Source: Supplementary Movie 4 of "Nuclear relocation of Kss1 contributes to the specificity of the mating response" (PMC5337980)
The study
The author tags Kss1 with a yellow fluorescent protein in living budding yeast, adds mating pheromone (α-factor), and measures where Kss1 is in the cell over time, in normal cells and in mutants of the mating pathway. Kss1 and Fus3 are the two MAP kinases activated by pheromone.

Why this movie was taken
It shows Kss1-YFP in cells lacking Fus3 (fus3∆). Left panel: brightfield. Middle panel (cyan): a CFP-tagged histone, Hta2, marking the nuclei. Right panel (yellow): Kss1-YFP, displayed over a fixed intensity range (100-900). The three panels show the same field. Cells sit in a well at 30 °C and are imaged by widefield epifluorescence with a 40x objective. α-factor (final 1 µM) is added at time 0. The printed clock runs from -3 min to +14 min over 18 frames, which suggests about 1 min per frame. No scale bar is seen in the frames shown.

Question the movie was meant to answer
In cells without Fus3, does the distribution of Kss1-YFP between nucleus and cytoplasm change after pheromone is added, and if so when and by how much?

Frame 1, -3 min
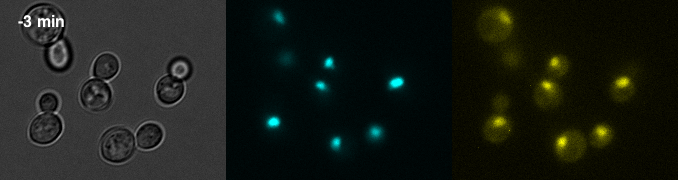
These budding yeast are at rest before pheromone, with Kss1 already concentrated in their nuclei. In each well-focused cell, Kss1-YFP is brightest where the histone Hta2-CFP marks chromatin, over a weaker cytoplasmic pool. Widefield blur mixes light from above and below the nucleus, so the true nuclear enrichment is probably steeper than it looks.

From other work, α-factor binds the receptor Ste2 and frees Gβγ, which recruits the scaffold Ste5 and starts the kinase relay Ste11, Ste7, then Fus3 and Kss1. These MAP kinases switch on mating genes through the transcription factor Ste12. Inactive Kss1 binds Ste12 with the Dig repressors and helps keep it off, and such nuclear partners could be what holds Kss1 here. With Fus3 deleted, Kss1 is the only MAP kinase left to carry the pheromone signal, so the experiment asks whether losing Fus3 lets the nuclear Kss1 pool shift once the pathway fires.

The cells are at mixed cell-cycle stages. Two pairs have a nucleus in each half, so they have finished or nearly finished nuclear division. Two other mothers carry small buds with no histone signal, and their nuclei lie toward the bud side. No mating projections are visible, as expected without pheromone.

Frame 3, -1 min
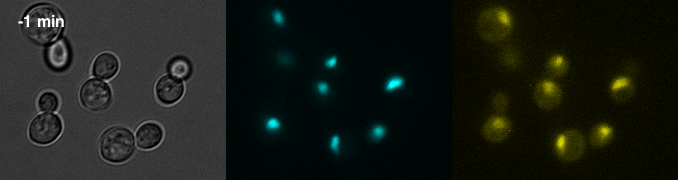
Without pheromone, the cells keep Kss1 concentrated in their nuclei, so the system is still at its resting balance. The nuclei themselves are moving and changing shape, and the Kss1-YFP peak follows Hta2-CFP each time. In the large mother of the lower pair, the nucleus becomes elongated along the cell edge, and in the mother with the brightest histone signal it stretches obliquely; in both, Kss1 takes on the same outline. Microtubule forces on the spindle pole bodies, or pressure from a neighbouring vacuole, probably cause this. No histone signal has entered that mother's bud, so the stretching alone cannot tell an early spindle from a deformed resting nucleus.

Nuclear Kss1 looks somewhat softer in the middle pair and the left-hand mother. The histone also blurs in the middle pair's mother, so nuclear movement out of focus explains at least part of this; the total Kss1 signal stays within about 2%, so bleaching does not. Since α-factor is still absent, this drift sets the baseline that a real pheromone response must exceed.

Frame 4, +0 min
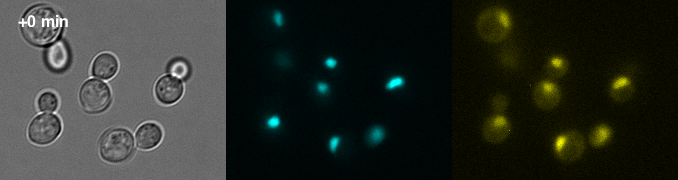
The cells have reached the moment of α-factor addition, and their Kss1 is still concentrated in the nucleus, with no consistent shift into the cytoplasm. This is expected if the pheromone has only just entered the well: it must mix and bind Ste2, and in other work MAP kinase phosphorylation builds up over the next few minutes. The frame therefore serves as the zero point, even if the first receptors are already occupied.

Nuclei keep moving, and Kss1 moves with them. In the upper cell of the middle pair, Hta2 and Kss1 both tighten into a compact spot, while in the smaller cell of the lower pair both become rounder and more diffuse. The sharpening in the middle pair suggests that its earlier softening came mostly from nuclear position or focus, not loss of Kss1. The cells look paler in brightfield, but so does the empty medium, so this is an illumination change. No cell has changed its outline.

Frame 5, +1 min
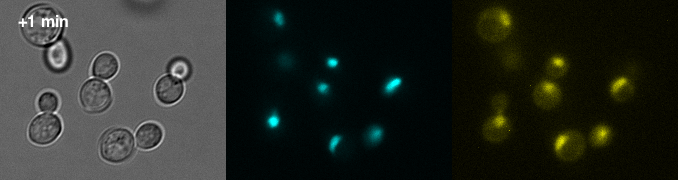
One minute after α-factor addition, the cells still hold Kss1 mainly in their nuclei, and no cytoplasmic shift stands out across the group. Kss1-YFP looks slightly weaker over the nucleus in the upper cell of the middle pair and in the mother with the brightest Hta2, but the change is no larger than the drift before pheromone. Any early signaling at Ste2 and Ste5 is therefore not yet visible as Kss1 relocation. Because Kss1 can be activated without leaving the nucleus, its position alone does not show whether the pathway has fired.

In the bright-histone mother, the granular interior gives way to a smooth region with a sharp oblique edge, probably a vacuole, though a small focus change could also reveal it. Its nucleus lies stretched beside that edge, and Kss1 follows the same outline. This fits the earlier idea of vacuolar pressure, without excluding microtubule forces. Its bud still has no clear histone signal, and no mating projection has formed.

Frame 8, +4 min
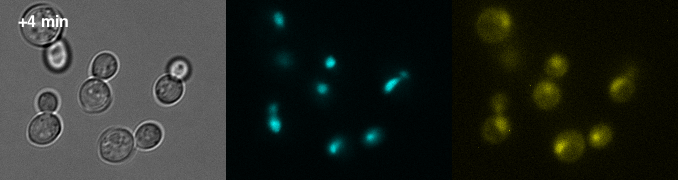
Kss1 leaves the nucleus in all the well-focused cells within 2 to 3 minutes of pheromone, partially and nearly in step. The nucleus-to-cytoplasm ratio of Kss1-YFP averages about 4.4 at +1 min, 3.6 at +2 and 3.1 at +3 to +4, a fall of roughly 30% that is larger than the drift before pheromone. The middle pair shows it best, because Kss1 fades over both nuclei while Hta2 stays fairly compact. The lower pair and the large upper cell keep visible nuclear peaks, but these have weakened too. Total Kss1 falls by only a few percent and the cytoplasm brightens in most cells, so the protein is redistributing rather than bleaching, and defocus is too small an effect to explain the loss. In other work, a sensor for Fus3 and Kss1 activity also responds within a few minutes (PMC4521377), so pathway activation probably loosens Kss1's hold on nuclear partners such as Ste12-Dig complexes. The frames do not report that binding.

Meanwhile, two budded mothers push chromatin toward their buds. The left-hand nucleus elongates, then forms a second lobe at the neck, and the bright-histone mother's nucleus extends a small lobe into its bud. Spindle or dynein forces, in early anaphase or nuclear migration, now explain that stretching better than vacuolar pressure. Pheromone arrests yeast in G1, so cells already past that point can continue dividing.

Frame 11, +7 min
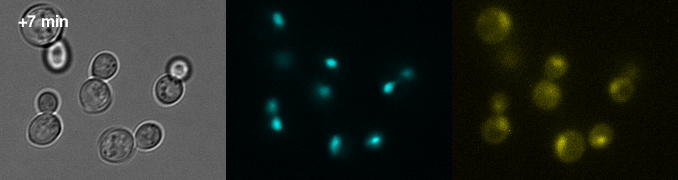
The fus3∆ cells hold Kss1 at a new, lower level of nuclear enrichment seven minutes after pheromone. The nucleus-to-cytoplasm ratio averages about 2.9, roughly two thirds of its value before pheromone and little changed since +4 min, so the loss is sustained but not strongly progressive. The lower pair and the large upper cell still show clear Kss1-YFP peaks over Hta2, yet these peaks remain weaker than at the start. In the upper cell of the middle pair, Kss1 forms a distinct nuclear cap as the nucleus flattens and then rounds up, but the cap is no richer in Kss1 than at +4 min. Its partner is only weakly enriched; its Hta2 blurs too, which accounts for a small part of that. A partial plateau suggests that some Kss1 stays bound in the nucleus, or that export and re-entry have reached a new balance.

Nuclear division also becomes clear. In the bright-histone mother, chromatin in the bud moves away until only a thin Hta2 strand joins the two masses, and the left-hand mother's two masses also separate further, so these are anaphases rather than nuclear migration. Spindle elongation probably drives them, in cells already past the G1 arrest point. Kss1 softens in the dividing bright-histone mother, where partitioning of its nucleus adds to the pheromone-driven loss.

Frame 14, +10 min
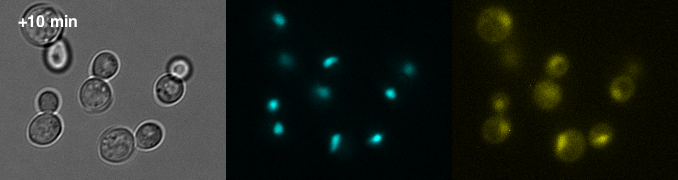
The fus3∆ cells keep their reduced nuclear Kss1 level ten minutes after pheromone, with neither a full exit into the cytoplasm nor a return to the resting state. The nucleus-to-cytoplasm ratio averages about 3.1, still roughly 70% of the value before pheromone. Kss1-YFP continues to follow Hta2 in the lower pair, where both nuclei are elongated, and in the large upper cell. The upper cell of the middle pair and the bright-histone mother now show softer, more rim-like Kss1 around a dark centre, most likely a vacuole that excludes it. That geometry squeezes nucleus and cytoplasm together and blurs the ratio in those two cells, but the shared loss does not depend on them.

Meanwhile, both anaphases progress. In the bright-histone mother, the Hta2 strand fades within one to two minutes and the mother's chromatin rounds up, consistent with late anaphase or telophase and spindle disassembly. The left-hand pair's two masses move farther apart and become compact, each with a Kss1 peak, so division itself has not dispersed the nuclear pool there. No mating projection is visible; in other work these generally take longer to form.

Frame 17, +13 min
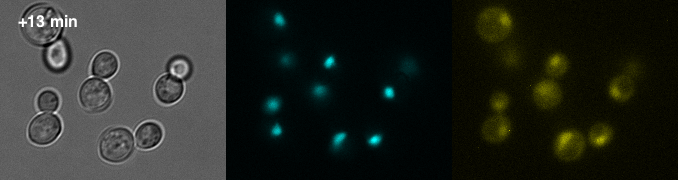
The fus3∆ cells still hold less nuclear Kss1 thirteen minutes after pheromone, at about 65% of the nucleus-to-cytoplasm ratio before treatment. Minute-to-minute changes ride on this plateau. In the upper cell of the middle pair, Kss1-YFP forms a somewhat clearer peak over Hta2 as the nucleus turns and rounds up, but the peak stays well below its value before pheromone. Its partner's peak sharpens and softens together with Hta2, so nuclear position and vacuole geometry explain these small swings, though not the earlier shared fall. The lower pair's nuclei turn and bend from minute to minute, and Kss1 follows them. There is no sign that the cells are recovering nuclear Kss1, which suggests that whatever released it still operates.

The chromatin masses in both dividing pairs have almost stopped separating, so spindle elongation is probably complete. The bright-histone mother's bud nucleus fades, most likely by moving out of focus, while the mother keeps a Kss1 peak beside its vacuole. No mating projection is visible.

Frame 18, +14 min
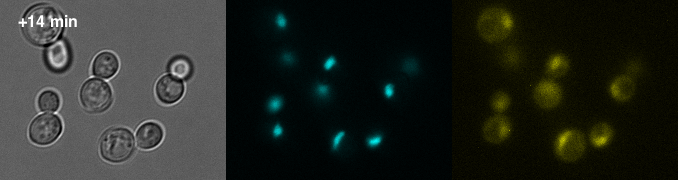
The fus3∆ cells end the movie with Kss1 still enriched in their nuclei, but at about two thirds of its starting ratio to the cytoplasm, fourteen minutes after pheromone. Over the last minute, the large lower-pair nucleus narrows into a bent rod and the nucleus in the upper cell of the middle pair becomes blunter, and Kss1-YFP follows both. The middle pair's lower cell stays only weakly enriched, partly because its Hta2 is blurred. Neither dividing pair clearly separates its chromatin further.

Across the movie, Kss1 makes one shared, partial exit between +1 and +3 min and then stays near the new level, with nuclear movement and division adding smaller swings. Total Kss1 falls by only about 6%, so this is mainly redistribution. Fus3 is therefore not required for Kss1 to leave the nucleus. Some other step set off by pheromone must suffice, possibly Kss1's own activation by Ste7 and its release from Ste12-Dig complexes. The movie does not measure kinase activity or that binding, and no mating projection has formed.

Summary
Kss1 starts this movie concentrated in the nuclei of fus3∆ cells, its peak overlapping Hta2. In other work, inactive Kss1 represses Ste12 through Dig1 (PMC10584130), and α-factor activates Kss1 through Ste2, Gβγ, Ste5, Ste11 and Ste7. From -3 to +1 min the nuclear pool stays prominent, with drift in single cells but no shared trend after the first minutes. Between +1 and +3 min, all seven well-focused cells lose part of it: the nucleus-to-cytoplasm ratio falls from about 4.4 to 3.1, then stays near 2.8 to 3.1 until +14 min. Visible nuclear peaks persist, most clearly in the lower pair and large upper cell, so the exit is partial and sustained. Nuclear movement adds minute-to-minute swings. Meanwhile, the left-hand and bright-histone mothers enter anaphase by about +4 min and have separated their chromatin by +10 min. No mating projection forms.

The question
Yes: without Fus3, Kss1 still shifts out of the nucleus after pheromone. The shift begins by +2 min, is mostly complete by +3 min, and lowers the nucleus-to-cytoplasm ratio by about one third on average (about 20 to 50% in single cells). Total Kss1 falls by only about 6% over the movie and the cytoplasm brightens in most cells, which argues against bleaching. Blurring images taken before the shift to mimic the observed defocus reproduces only a small part of it. In the companion movies, cells lacking Ste5 or Ste11 show no comparable fall, so the mating cascade is needed. Wild-type cells fall to about the same fraction, already by +2 min. Fus3 is therefore dispensable for Kss1 exit, though it may speed it by about a minute. That difference rests on a few cells in one movie each, and saturated nuclei may hide part of the wild-type fall. Widefield blur also makes the true ratios uncertain.

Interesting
1. Cells differ: the middle pair loses about 40 to 45% of its ratio, the lower pair and large upper cell about 25 to 30%. Cell-cycle stage could matter, since in other work a Fus3/Kss1 activity sensor responds in G1 and G2/M cells but mostly not in S phase (PMC4521377). I am moderately sure of the difference, not its cause; nuclear position contributes. Test it with a Whi5 marker, a MAP kinase activity sensor and z-stacks.

2. Two cells go through anaphase after pheromone, and their mothers lose nuclear Kss1 on the same schedule as the others, although partitioning of the nucleus adds to the later loss. The left-hand bud shows a Kss1 peak over its new chromatin by +10 min. That peak could be inherited Kss1 or renewed import. Photobleaching the bud's nuclear pool would separate these, and longer imaging would show whether the daughters arrest in G1.

3. About two thirds of the ratio remains after the fast exit. Either some Kss1 stays bound in the nucleus, or exchange settles at a new balance. The movie cannot tell these apart. Photobleaching the nucleus before and after pheromone would measure exchange, and Kss1 that cannot bind Ste12-Dig complexes would test whether release from them sets the level.

